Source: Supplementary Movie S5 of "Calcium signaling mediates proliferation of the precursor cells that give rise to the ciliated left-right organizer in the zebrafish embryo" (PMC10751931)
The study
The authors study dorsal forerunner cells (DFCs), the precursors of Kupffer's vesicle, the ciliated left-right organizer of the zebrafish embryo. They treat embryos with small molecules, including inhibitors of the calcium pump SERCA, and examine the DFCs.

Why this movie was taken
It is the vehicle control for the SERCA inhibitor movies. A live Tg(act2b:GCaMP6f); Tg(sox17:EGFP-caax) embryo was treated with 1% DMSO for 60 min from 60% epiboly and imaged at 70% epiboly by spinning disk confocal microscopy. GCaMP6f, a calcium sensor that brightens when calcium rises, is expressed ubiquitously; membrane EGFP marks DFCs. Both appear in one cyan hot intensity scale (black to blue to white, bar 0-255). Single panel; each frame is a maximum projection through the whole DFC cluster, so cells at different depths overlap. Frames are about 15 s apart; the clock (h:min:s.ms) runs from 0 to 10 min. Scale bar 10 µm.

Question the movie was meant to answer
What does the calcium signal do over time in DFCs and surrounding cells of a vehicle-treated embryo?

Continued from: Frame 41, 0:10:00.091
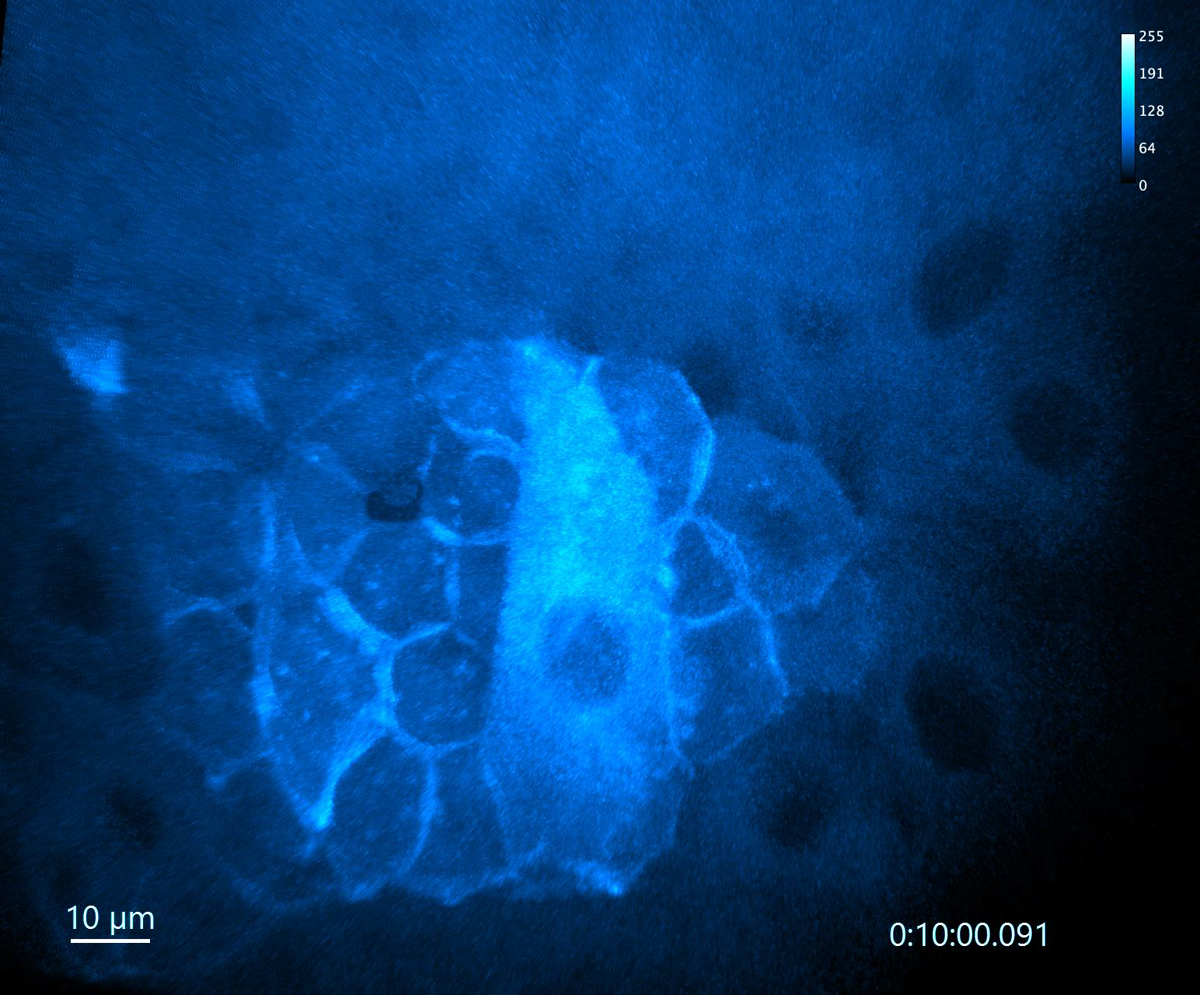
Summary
Dorsal forerunner cells (DFCs) stay a cohesive, motile cluster by continually adjusting their contacts, while SERCA and membrane transporters are expected to hold cytosolic calcium low. In this vehicle-treated embryo, no cell filled with calcium signal in the first 1:15. Weak rises within the cluster's footprint followed at 1:30–2:15, the clearest at 1:45. Single cells fired strongly at 2:30, 3:30 and 4:15, and two distant cells fired together at 5:45. From 6:45 almost every frame had activity: rises at 6:45–7:30, 8:00, 8:30 and 8:45, several cells at 9:15–9:30, and two more at 10:00. Most rises appeared within one 15 s interval and were gone by the next frame or so, consistent with effective clearance. No front crossed the tissue, so firing looks sporadic, although local spread at 9:15–9:30 is possible. Some sites fired repeatedly. The broadest cells had dark probable nuclei and crossed DFC outlines, fitting flat enveloping-layer cells. Meanwhile the DFCs remodelled throughout: a central gap repeatedly opened and narrowed (about 3 to 36 µm²), neighbouring cells rounded or became angular, and membrane sheets changed their overlap, without visible calcium spikes in those cells.

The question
Under vehicle, calcium stays near rest in most cells and is interrupted by brief, isolated transients, mostly in cells around or overlapping the DFC cluster. They become more frequent late: about twice as many in the second half as in the first. The movie answers this clearly for surrounding cells (3:30, 4:15, 5:45, 7:15, 9:15–9:30), but only partly for DFCs. Rises within the cluster's footprint (1:45, 2:15, 6:45–7:30, 8:00, 8:30, 9:30, 10:00) cannot be firmly assigned to DFCs, because depths are projected together and GCaMP6f shares a channel with EGFP. The best DFC candidates are the vegetal-edge patch at 1:45 and a small DFC at 6:45–7:30 and 9:30. Spikes shorter than 15 s could be missed. In the study's untreated movie such transients are about as common as here, whereas its thapsigargin and cyclopiazonic acid movies show no comparable brief flashes. That fits a need for working SERCA to keep stores loaded. It is one embryo each, however, and the inhibitor movies lose half or more of their signal over 10 min, so weak events could be harder to see.

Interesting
1. Probable enveloping-layer cells fire over quiet DFCs, most plainly at 3:30 and 10:00. DFCs arise from the enveloping layer and keep apical contacts with it (PMC8460252), so this epithelium is well placed to signal to them. I am fairly confident of the cell type, but signalling is a guess. Unprojected stacks with a red DFC membrane marker would test the first; enveloping-layer-specific calcium buffering would test the second.

2. The same sites fire repeatedly. One at the blastoderm edge lit up at 4:15, 5:45 and 10:00, allowing for drift; the broad cell of 3:30 fired again, weakly, at 9:30; and the cell over the cluster at 10:00 probably also gave the 7:00 and 8:30 rises. Some cells may be unusually excitable, or local cues may act there. Confidence is high for the 3:30 cell, whose nucleus can be followed, and moderate for the others. Nuclear tracking with imaging every 1–2 s over a longer period would tell.

3. The cluster narrows by roughly a tenth while its central gap opens and closes. DFCs may be compacting, with contacts adjusted by actomyosin and cadherin; inhibiting myosin II is known to break up the DFC cluster (PMC4958335). The gap changes are clear; compaction is less so, because tilt and drift could contribute. Three-dimensional tracking with myosin and E-cadherin reporters, plus mild myosin inhibition, would test it.

